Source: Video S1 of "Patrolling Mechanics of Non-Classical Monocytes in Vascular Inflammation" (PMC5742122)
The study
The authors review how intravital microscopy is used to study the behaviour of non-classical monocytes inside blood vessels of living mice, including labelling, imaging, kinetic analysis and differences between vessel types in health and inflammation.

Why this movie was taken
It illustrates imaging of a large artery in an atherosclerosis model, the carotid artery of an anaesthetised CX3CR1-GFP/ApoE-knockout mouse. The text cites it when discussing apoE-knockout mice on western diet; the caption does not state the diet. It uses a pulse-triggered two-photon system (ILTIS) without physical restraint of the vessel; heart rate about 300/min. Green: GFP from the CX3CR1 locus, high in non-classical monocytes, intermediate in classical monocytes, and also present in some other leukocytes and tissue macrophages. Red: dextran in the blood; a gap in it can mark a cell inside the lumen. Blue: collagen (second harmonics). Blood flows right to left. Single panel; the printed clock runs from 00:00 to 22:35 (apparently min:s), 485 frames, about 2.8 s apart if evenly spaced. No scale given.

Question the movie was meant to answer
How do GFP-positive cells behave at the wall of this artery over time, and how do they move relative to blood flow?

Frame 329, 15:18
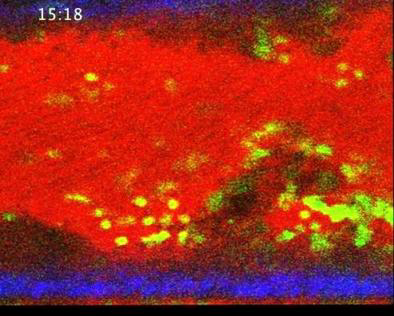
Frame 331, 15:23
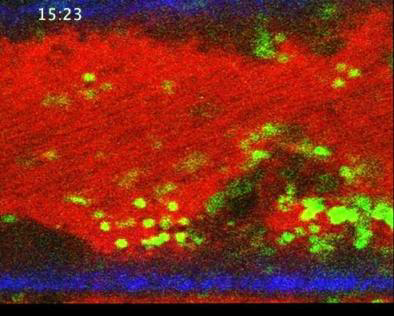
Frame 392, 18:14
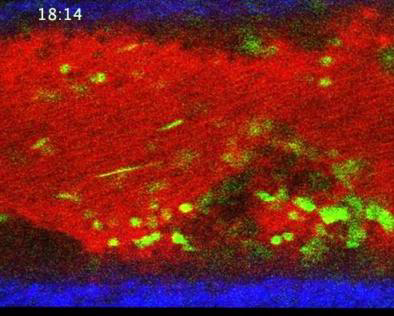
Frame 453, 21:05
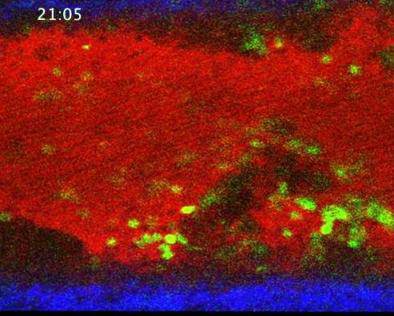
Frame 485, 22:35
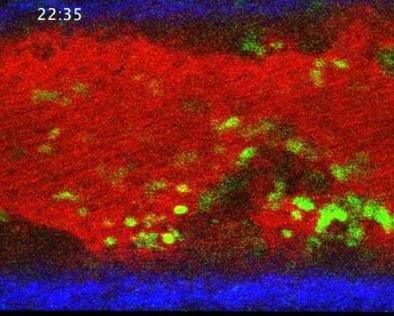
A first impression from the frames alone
A monocyte-like cell stretches toward the plasma-poor tissue, crosses onto it and fades: candidate wall entry. Frames: at 18:03-18:14 a bright cell at the border of the upstream plasma pocket is elongated toward the gap. By 18:42 a compact bright cell lies within the gap, by 19:19-19:58 it has moved further downstream and is dimmer, and by 20:37 it is gone. Nearby bright cells keep their places. Knowledge: monocytes elongate and crawl to an exit site before diapedesis, and signal falls as a cell sinks out of the plane or under tissue. Inference: fading over more than a minute differs from the abrupt losses elsewhere, so this is the movie's best candidate for a cell entering or crossing over a lesion. Crawling over the tissue surface and then leaving focus is about as likely.

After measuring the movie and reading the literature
Cell crawls onto plaque, dims, vanishes in one frame
One white-cell-like body in a diseased mouse artery stretches, crawls downstream onto a plasma-poor patch, dims in about ten seconds, creeps on for more than a minute and a half and then disappears between two frames, as most other cells lost in this part of the movie do, so the slow fade that suggested entry into the wall is not there.

Patrolling monocytes in large arteries crawl on the endothelium and can slip, roll or let go. The first reader proposed something rarer for one cell: that it stretches towards plasma-poor tissue, crosses onto it and fades slowly as it enters the wall. Which side of the endothelium it is on cannot be tested here, for want of a z-stack or endothelial label.

The cell is real. After registration it makes one unbroken trail from the edge of the upstream plasma pocket, downstream into the dextran-poor gap. It elongates, to about 8 x 3 px sigma at frame 392, and is compact by 402.

The slow fade is not there. Green signal drops about 2.5-fold in three frames (401-404, about 8 s), stays near a plateau for about 104 s, and disappears between frames 441 and 442; raw peaks agree. Widely spaced stills made two steps look like a ramp. Four of four fixed neighbours do not follow it. Nor is the final loss unusual: 10 of 13 clear losses in frames 345-485, this one included, took one frame, although that census under-counts slow fades.

Up to frame 392 the cell leaves a hole in the dextran, as an adherent neighbour does, so it was then in plasma. Against my reading, that hole is gone by 393-400 while the cell is still bright, so its luminal position afterwards is inferred. At the first dimming its outline shrinks and does not blur. A brief doubling of speed at that moment may be a slip, or just the rear leaving view. I infer that it re-seated on the lesion flank with less of its body in the section, then detached or left the plane. A one-frame spot near the same place (frame 363) suggests the surface is reached from blood.

Two other readings survive: entry (about 13%) and two neighbouring cells (about 10%). The main argument for entry, a fade unlike the other losses, fails.

The source review already describes downstream arterial crawling, mixed slow and fast phases, confined crawling near plaque and eventual detachment of most patrollers, and calls extravasation in atherogenesis debated. Its Figures 1 and 2 and table do not show this event. A later review says patrolling monocytes rarely extravasate. The primary carotid study could not be opened. This is one cell and an ordinary example of known behaviour. Fast z-stacks with CD31 labelling of edge-crossing cells would settle the side.

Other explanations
1) Entry into or under the lesion (about 13%). FOR: dimming at the tissue edge, slow creep after it, loss of the dextran hole from frame 393 while still bright. AGAINST: first drop about 8 s, then a plateau, then a one-frame loss with neighbours unchanged; a cell held in tissue is not expected to vanish so (inference). Untested: endothelial side.
2) Two cells, a bright one leaving at 402-404 beside a dimmer one (about 10%). FOR: step in brightness and size. AGAINST: no dim cell ahead of it before frame 400 in the kymograph; peak x goes 255, 254, 253, 250, 248 over 401-405. Not fully excluded, as a bright cell could hide a dim neighbour.
3) Focus, gain or registration artefact (under 5%). AGAINST: 4 of 4 neighbours do not step with it; raw peaks agree; mean blue dips at 406-407 and 440, not at either step.
4) Bleaching: rejected by the abrupt steps and stable neighbours.

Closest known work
Nearest opened: PMC5742122, the source review: same movie; downstream crawling, mixed slow and fast phases, confined patrolling near plaque, eventual detachment. What is left as new: only the frame-by-frame description of one cell, with no new principle.
PMC8485030 (opened): patrolling monocytes rarely extravasate and usually detach after crawling; confined crawling near atheroma plaques. Same class; review.
PMC6382425 (opened): two-photon imaging of CX3CR1+ monocytes recruited into transplanted plaques in real time; different preparation, no matching edge-crossing described.
PMC5834547 (opened, passages): crawling patrolling monocytes in inflamed cremaster venules; no plaque crossing in the passages read.
PMC5446289 (Quintar 2017; tried, not in the open collection; known only through): the primary carotid study; whether it shows such an event is unchecked.
PMC5783934 (not opened; abstract): live imaging of human patrolling monocytes extravasating to tumours, a precedent for rival 1.

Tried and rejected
Gradual fade: rejected, two steps and a plateau. Shared focus or brightness drift: rejected. Two-cell swap: disfavoured, not excluded. Dextran exclusion as a test of endothelial side: positive to frame 392, lost by 393-400, no power after 404, where the expected hole (about 14% of 70 grey levels, inferred from the control) lies within the null. A first pixel-wise census of sudden losses gave 985 noisy hits and was replaced by a tracking census with 13 losses.

